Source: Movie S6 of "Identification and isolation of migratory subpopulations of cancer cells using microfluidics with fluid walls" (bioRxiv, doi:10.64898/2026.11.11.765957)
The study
The authors jet-print dumbbell-shaped circuits of culture medium under FC40 oil in ordinary Petri dishes. Each has two chambers (1.8 x 1.8 mm) joined by a narrow conduit (1 mm long, 0.2 mm wide). About 500 human PC3 prostate cancer cells are seeded in the right chamber; about 3 h later, medium with 20% fetal bovine serum, as chemoattractant, is put in the left chamber. Cells are then filmed by live imaging.

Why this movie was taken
It accompanies an analysis of the shape and motility of individual cells. Two dumbbells are shown, one above the other, each with a printed text label; they are presumably serum-treated, though this is not stated for this movie. Grey is phase contrast, with the fluid walls visible as faint outlines; green is eGFP expressed by the PC3 cells. Images are hourly, with a printed clock from 0 to 66 h; imaging began after serum was added. The file appears to loop the sequence three times. Scale bar 1 mm.

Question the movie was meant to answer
How do the size, shape and movement of individual cells compare between the two dumbbells over time?

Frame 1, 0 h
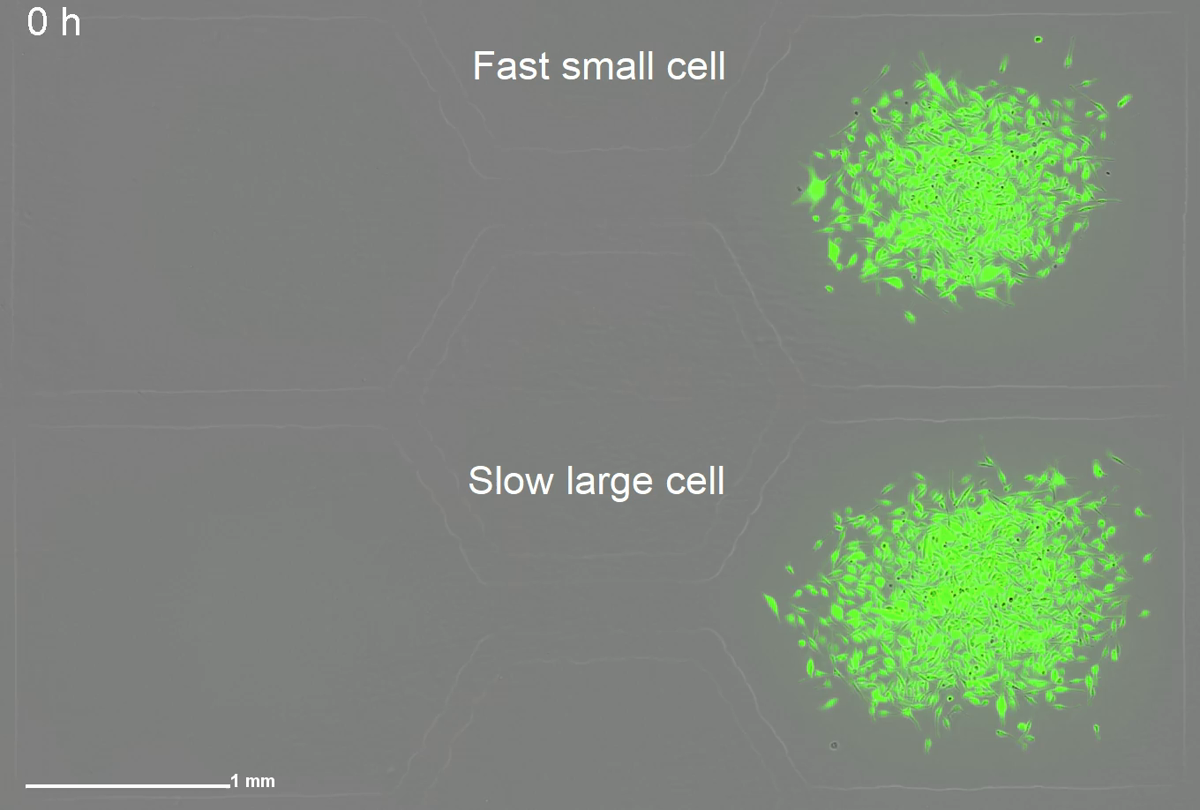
The system is a population of PC3 prostate cancer cells attached to a dish in each of two medium-filled dumbbells, whose fluid walls are held in place by the surrounding oil. PC3 cells generally crawl by pushing out actin-rich protrusions, gripping the substrate through integrins and pulling up the rear with actomyosin. Serum supplies growth factors and lipids such as LPA that can both attract cells and make them move and divide more. If both circuits received serum in the cell-free chamber, a gradient should be spreading through the conduit over hours, though nothing here shows it directly. The test is which individual cells leave the colony and cross, and whether size and shape go with speed.

At 0 h the eGFP-expressing cells have already adhered: many are spindle-shaped or polygonal with thin processes, packed in the centre and looser at the rim. Both conduits and far chambers are empty, so no cell has yet crossed. The populations are mixed, and the "fast small" dumbbell itself holds a very large, branched cell at its conduit-facing edge, possibly a polyploid giant cell. The labels therefore probably refer to particular migrants rather than whole colonies. An elongated cell leads the lower colony's conduit-facing edge, but one frame cannot show speed or direction.

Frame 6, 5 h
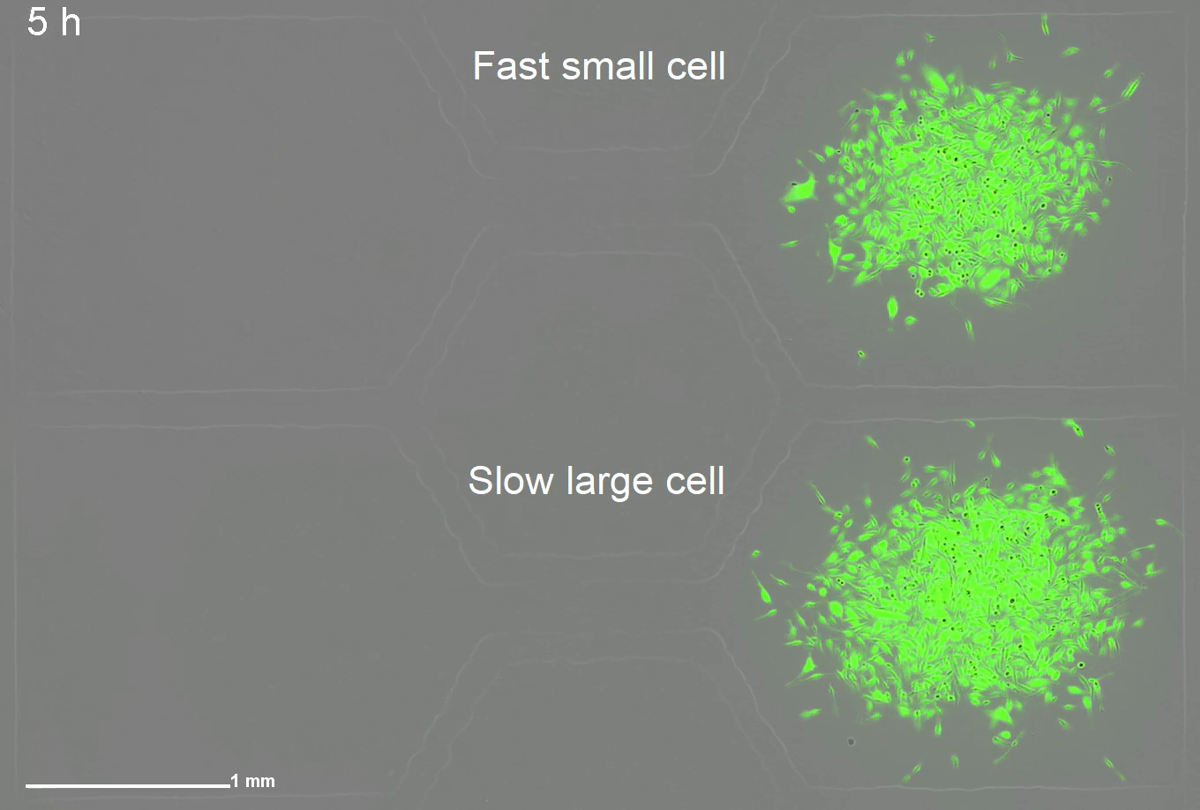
The rim cells of both colonies are crawling onto free substrate in every direction, including away from the conduit, while the dense centre stays put. This looks more like dispersal from a crowded patch, perhaps with contact inhibition of locomotion and serum-driven motility, than chemotaxis through the conduit. Another possibility is a self-made gradient: melanoma cells break down LPA and climb outward away from their own colony (PMC5578429). Large serum proteins would probably need many hours to diffuse this far, so the intended cue could still be weak. Both conduits remain empty.

Speed is already uneven. In the "slow large" dumbbell, a small cell covers roughly 0.2 mm and passes the elongated leader, which barely advances. In the other, the giant cell pulls in its branches and becomes wedge-shaped, advancing under 0.1 mm toward the conduit, while a small cell at the colony's lower edge travels about 0.35 mm, though not into the conduit, and ends rounded. More compact, dark-centred cells appear in both colonies, and by 5 h a few are tight pairs with two dark centres, so some are probably dividing, though detachment or death is possible for others. A few pairs hint that small cells move faster, but that is not yet a trend.

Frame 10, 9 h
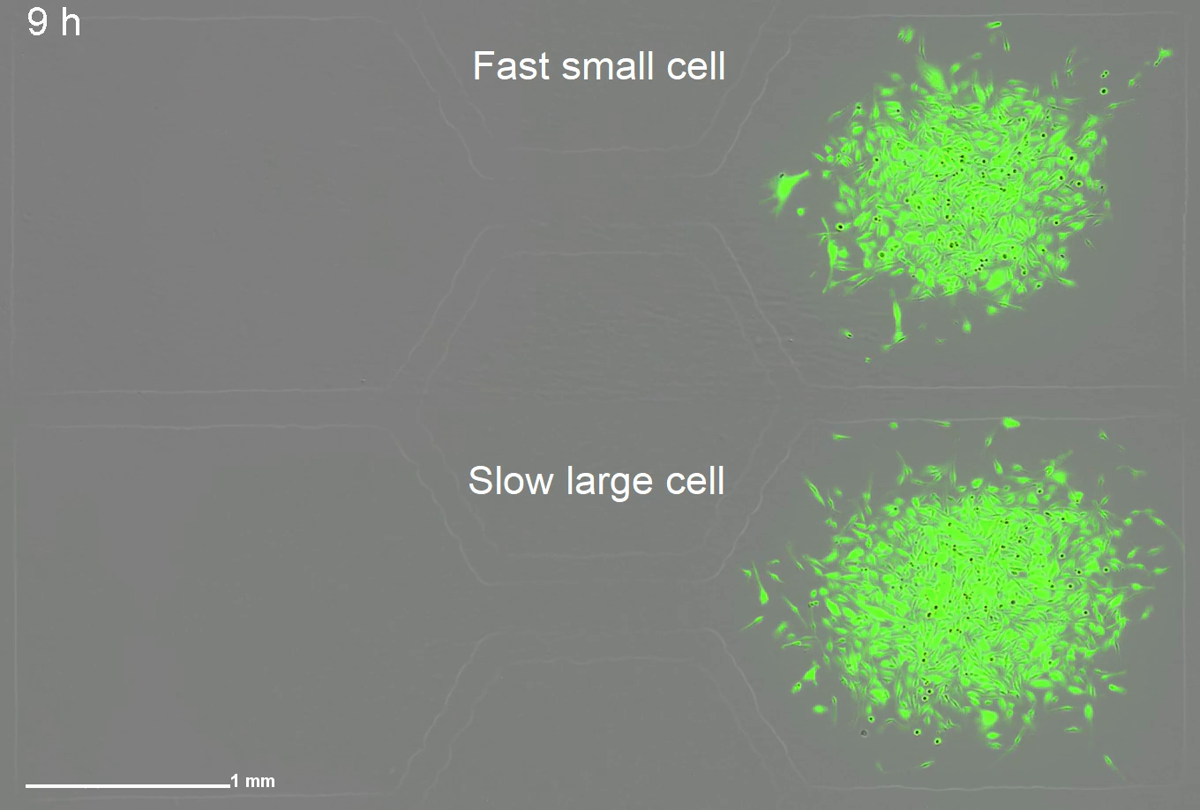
The cells keep scattering. In the "fast small" dumbbell, the small cell below the colony respreads into a spindle at 6 h and rounds up again by 7 h, but it does not divide: it sets off intact as one compact, dark-centred body and covers about 0.2 mm toward the conduit side by 9 h. A fainter scrap of eGFP beside it at 8–9 h probably belongs to a neighbour, whose process already lay there at 5–7 h. Rounding and respreading are therefore part of how this cell crawls, perhaps cycles of weak and firm adhesion, and roundness alone is not evidence of mitosis.

The giant cell now has clear polarity: a broad front, probably a lamellipodium, faces the conduit while its rear narrows toward the colony. It still gains under 0.1 mm in 4 h, so polarity does not guarantee speed.

Size also predicts speed poorly here. A small cell beside the giant barely moves, whereas a fairly large cell, or tight pair, in the "slow large" dumbbell glides about 0.3 mm along the fluid wall, perhaps guided by that barrier. The elongated leader there stays put. No cell has entered either conduit, so chemotaxis remains unproven.

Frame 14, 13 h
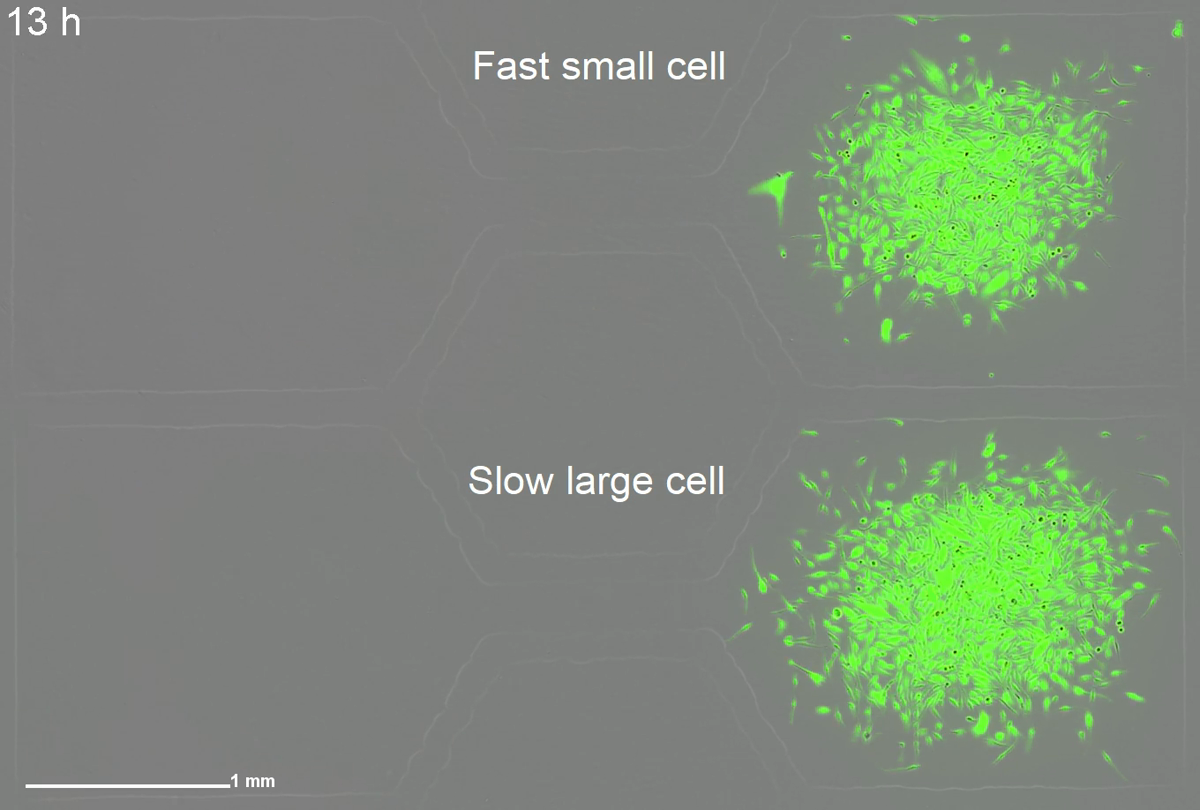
A small, highly motile PC3 cell now stands out in the "fast small" dumbbell. The cell that has been rounding and respreading below the colony crawls around its edge toward the conduit side, covering about 0.5 mm in 4 h in fairly even hourly steps. It stays compact and dark-centred, with a faint lamella, so adhesions are probably turning over quickly. It has been on the move since the first hour, so its speed looks like a lasting property of this cell rather than a brief response to a cue.

The giant cell does the opposite: its wedge becomes a three-armed star, with one arm toward the conduit, yet its body hardly advances. Competing protrusions, each anchored by adhesions, probably pull against one another. The small cell beside it can no longer be separated from it, perhaps through overlap.

In the "slow large" dumbbell, the elongated leader again stays put, while the large wall-gliding cell turns back toward the colony, weakening my wall-guidance idea. Other cells still disperse away from the conduits, which remain empty, so the fast cell's heading alone does not show chemotaxis.

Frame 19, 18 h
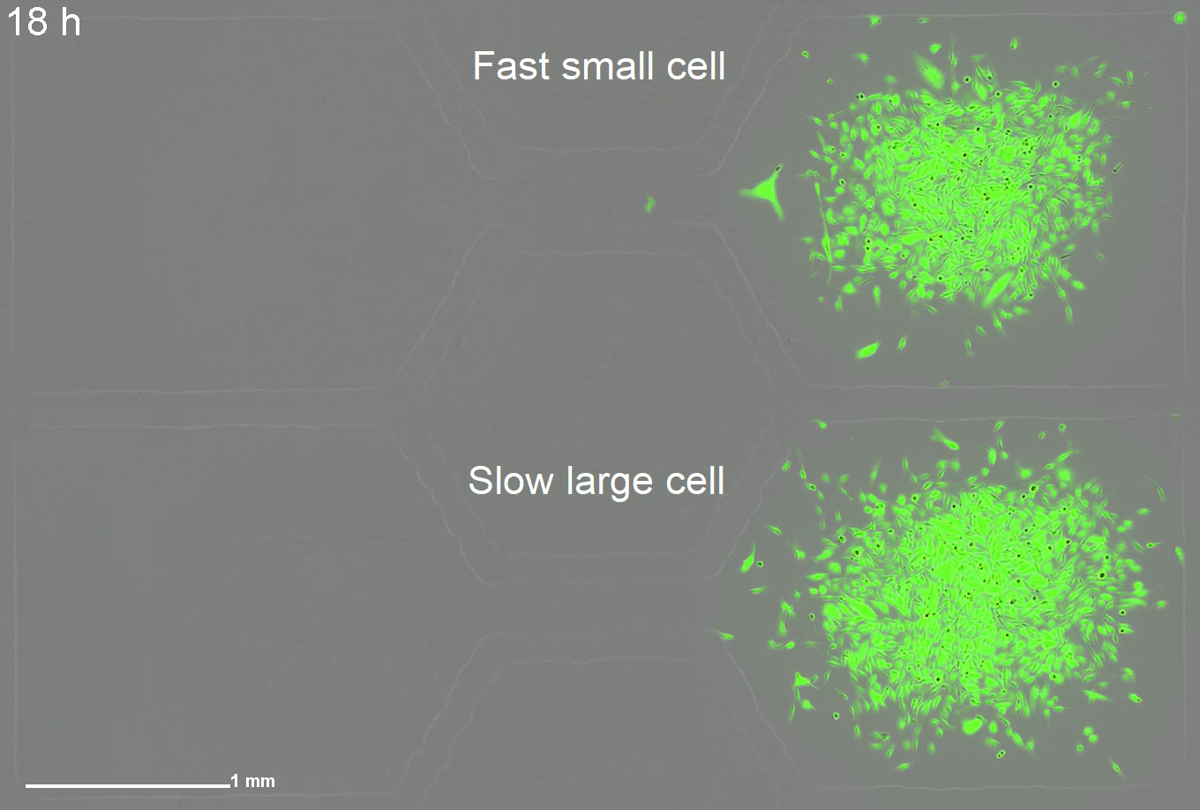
The small, highly motile PC3 cell becomes the first to enter a conduit. It crawls past the giant cell to the mouth by about 16 h and lies roughly 0.3 mm inside by 18 h. It travels about 0.75 mm in 5 h, with its longest hourly steps, near 0.2 mm, once it heads straight down the channel. This is very probably the "fast small cell". Rapid adhesion turnover and stable front-rear polarity could sustain such persistence. Its turn into the conduit fits sensing of serum, but a persistent walker that happens to meet the opening would look similar.

The giant cell keeps its three arms and creeps only about 0.05 mm, so the size contrast is strong here. A large cell below that colony also moves slowly, about 0.15 mm.

In the "slow large" dumbbell, the elongated leader shortens its long process and shifts about 0.1 mm, mostly along the colony edge. A small cell nears the conduit mouth but gains under 0.1 mm, so small size alone does not confer speed.

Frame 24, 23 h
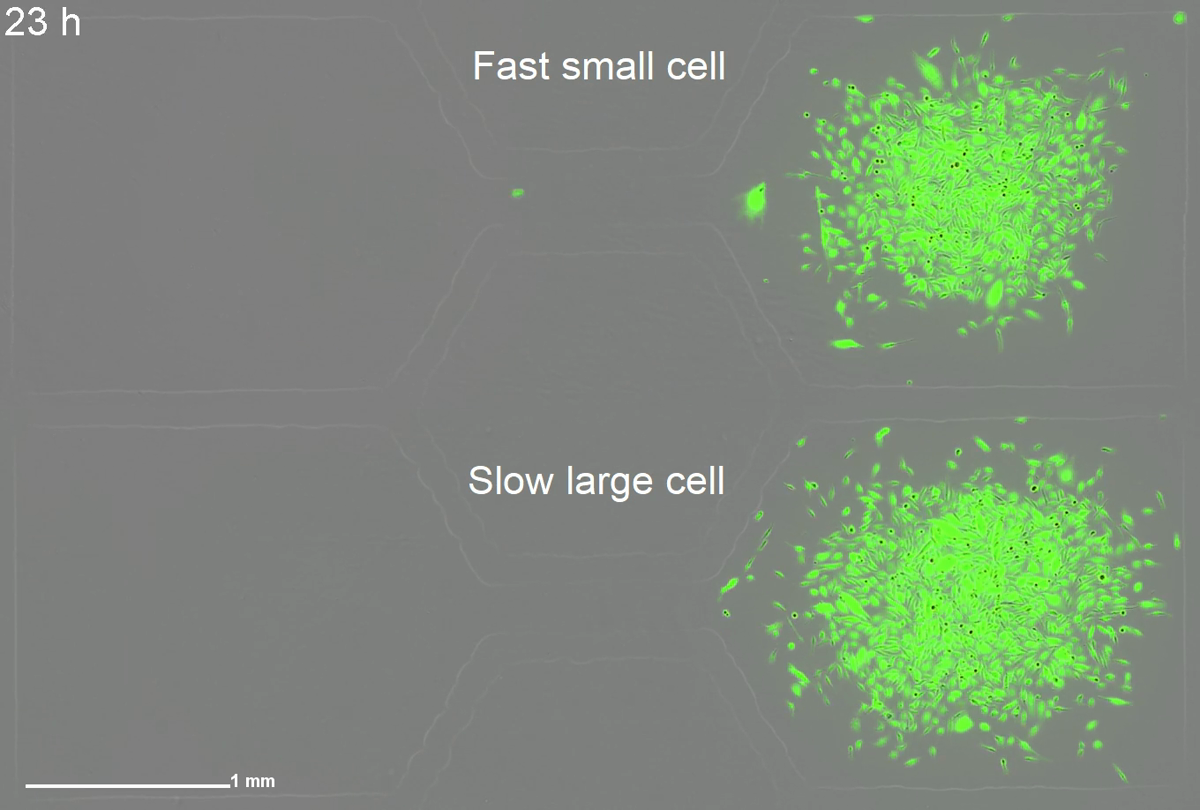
The small PC3 cell keeps migrating ahead of its colony and nearly crosses the conduit, gaining about 0.65 mm in 5 h. It advances roughly 0.18 mm each hour until 21 h, then shifts mostly sideways for an hour before resuming more slowly. That pause suggests its front briefly lost or reoriented polarity, as crawling cells often do. Its heading fits serum attraction, but the channel itself also favours straight runs.

The giant cell retracts its arms and gathers into a broad, frayed oval, yet moves only about 0.07 mm. Losing its competing arms does not free it, so my tug-of-war explanation is at best incomplete; strong adhesion or weak polarity may also hold it.

In the "slow large" dumbbell, cells are dividing at the colony's front. The small cell at the mouth rounds up at 21 h, falls back about 0.15 mm by 22 h and is a tight pair with two dark centres at 23 h, very probably mitosis; it loses its forward position by dividing. A neighbour of the elongated leader does the same, round at 18–19 h and two small cells at 20 h. The leader itself creeps about 0.16 mm toward the mouth, and several slender cells align with the slanted fluid wall behind it, reviving wall guidance as a possibility.

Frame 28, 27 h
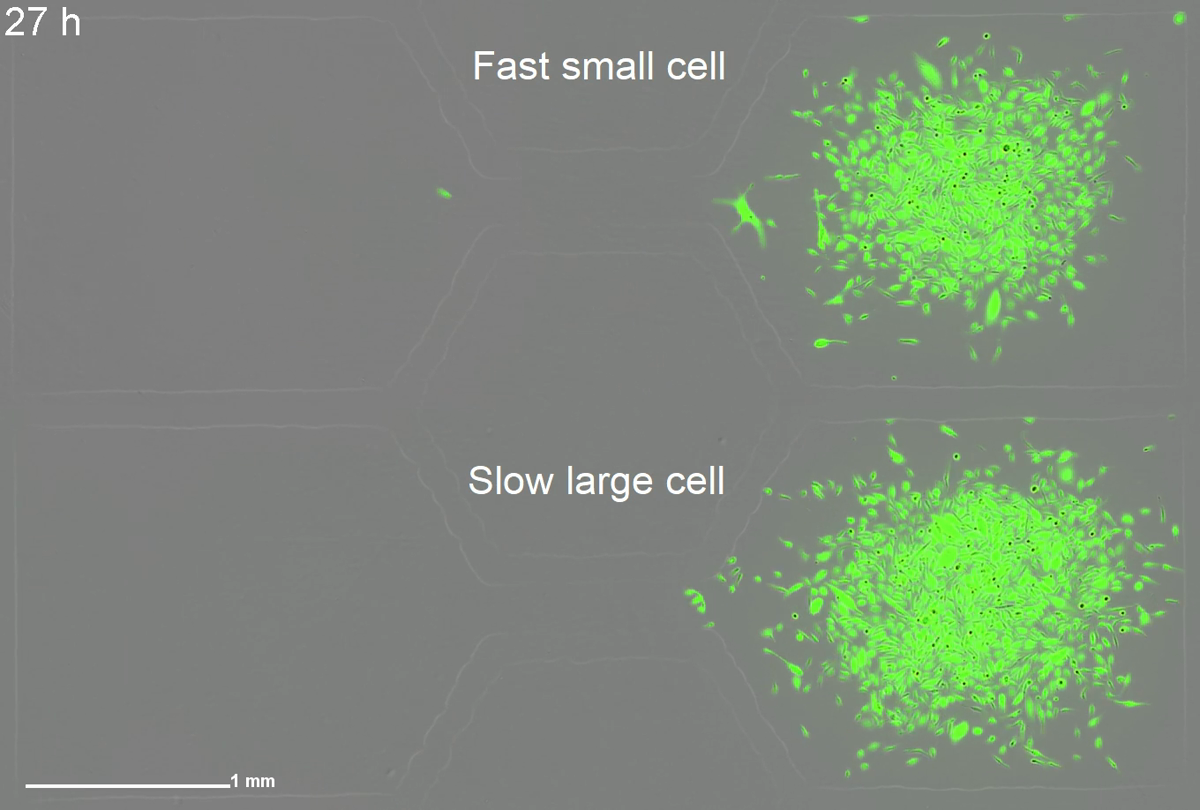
The small PC3 cell completes the crossing, leaving the conduit at about 25 h, but it slows as it emerges: its hourly step falls from roughly 0.13 mm to 0.05–0.1 mm, and it bends before stretching into a spindle again. Loss of channel confinement, a flatter serum gradient or saturated receptors could each weaken its persistence; this movie cannot separate them.

The giant cell re-extends long arms, one reaching the conduit mouth and another trailing behind, yet its body shifts only about 0.07 mm. It is therefore cycling its protrusions with little travel to show for it, perhaps because its rear fails to release.

In the "slow large" dumbbell, the pair at the mouth separates into two small cells by 24 h, completing that division, and one daughter heads back to the mouth's edge. What is probably the elongated leader compacts and stalls until 25 h, then flattens and enters the conduit, advancing about 0.18 mm over the interval, nearly all of it in the last two hours. Its eGFP footprint grows by about half as it spreads. It is now a two-lobed crescent, perhaps a curved lamellipodium or two touching cells. Smaller cells gather behind it at the mouth.

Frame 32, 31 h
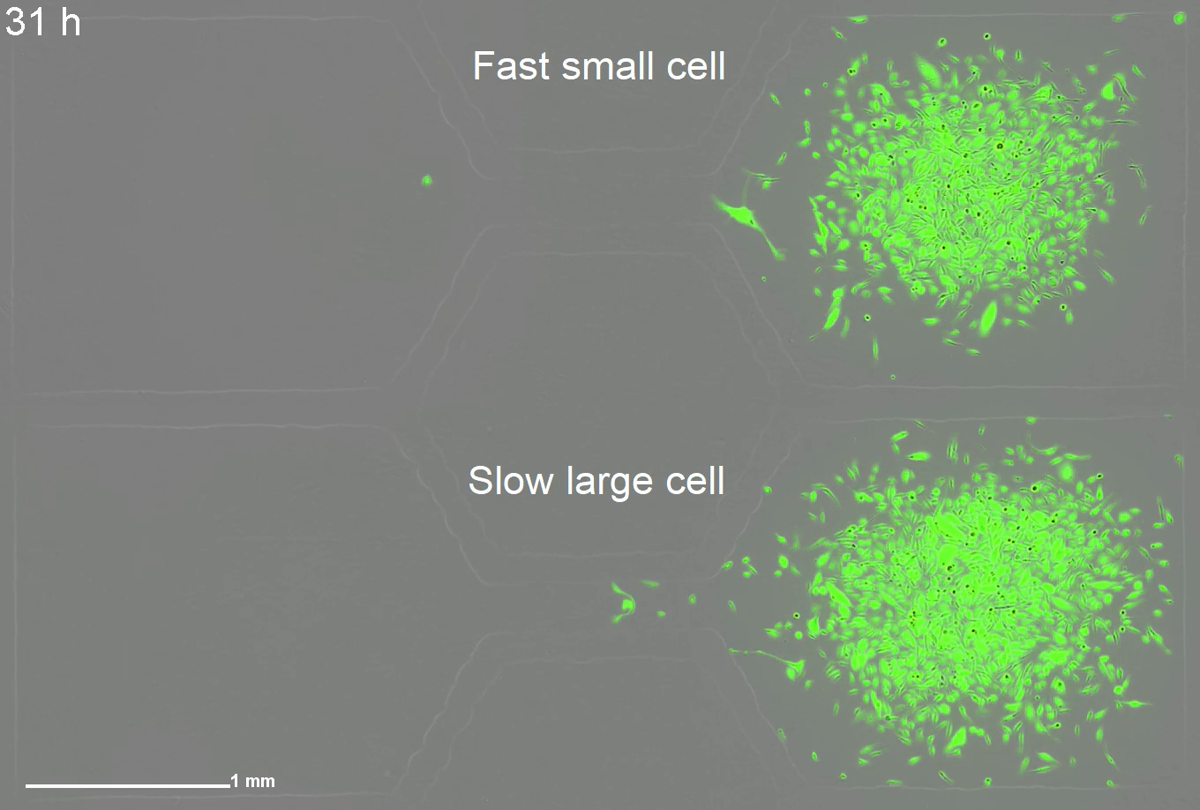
The two leading migrants swap tempo: the small cell, now in the far chamber, nearly stops while the "slow large" leader advances steadily. The small cell gains only about 0.1 mm, mostly before 29 h, then goes from a thin spindle at 30 h to a compact sphere at 31 h. It could be entering mitosis, since adherent cells disassemble focal adhesions to round up for division (PMC9106588), but it has already rounded and respread once at 5–8 h without dividing, so a simple loss of adhesion is just as likely. Either way, the pause may owe little to serum.

The "slow large" leader covers about 0.35 mm down its conduit, near 0.09 mm per hour, half the small cell's pace there. It keeps a forked, curved front, so a branched shape does not prevent directed travel. Three smaller cells follow it in, one of them probably a daughter of the division at the mouth; they may be drawn by the same cue or pushed by crowding. Behind them, another cell extends a 0.3 mm process toward the mouth.

The giant cell stretches its arms further, but its body hardly moves.

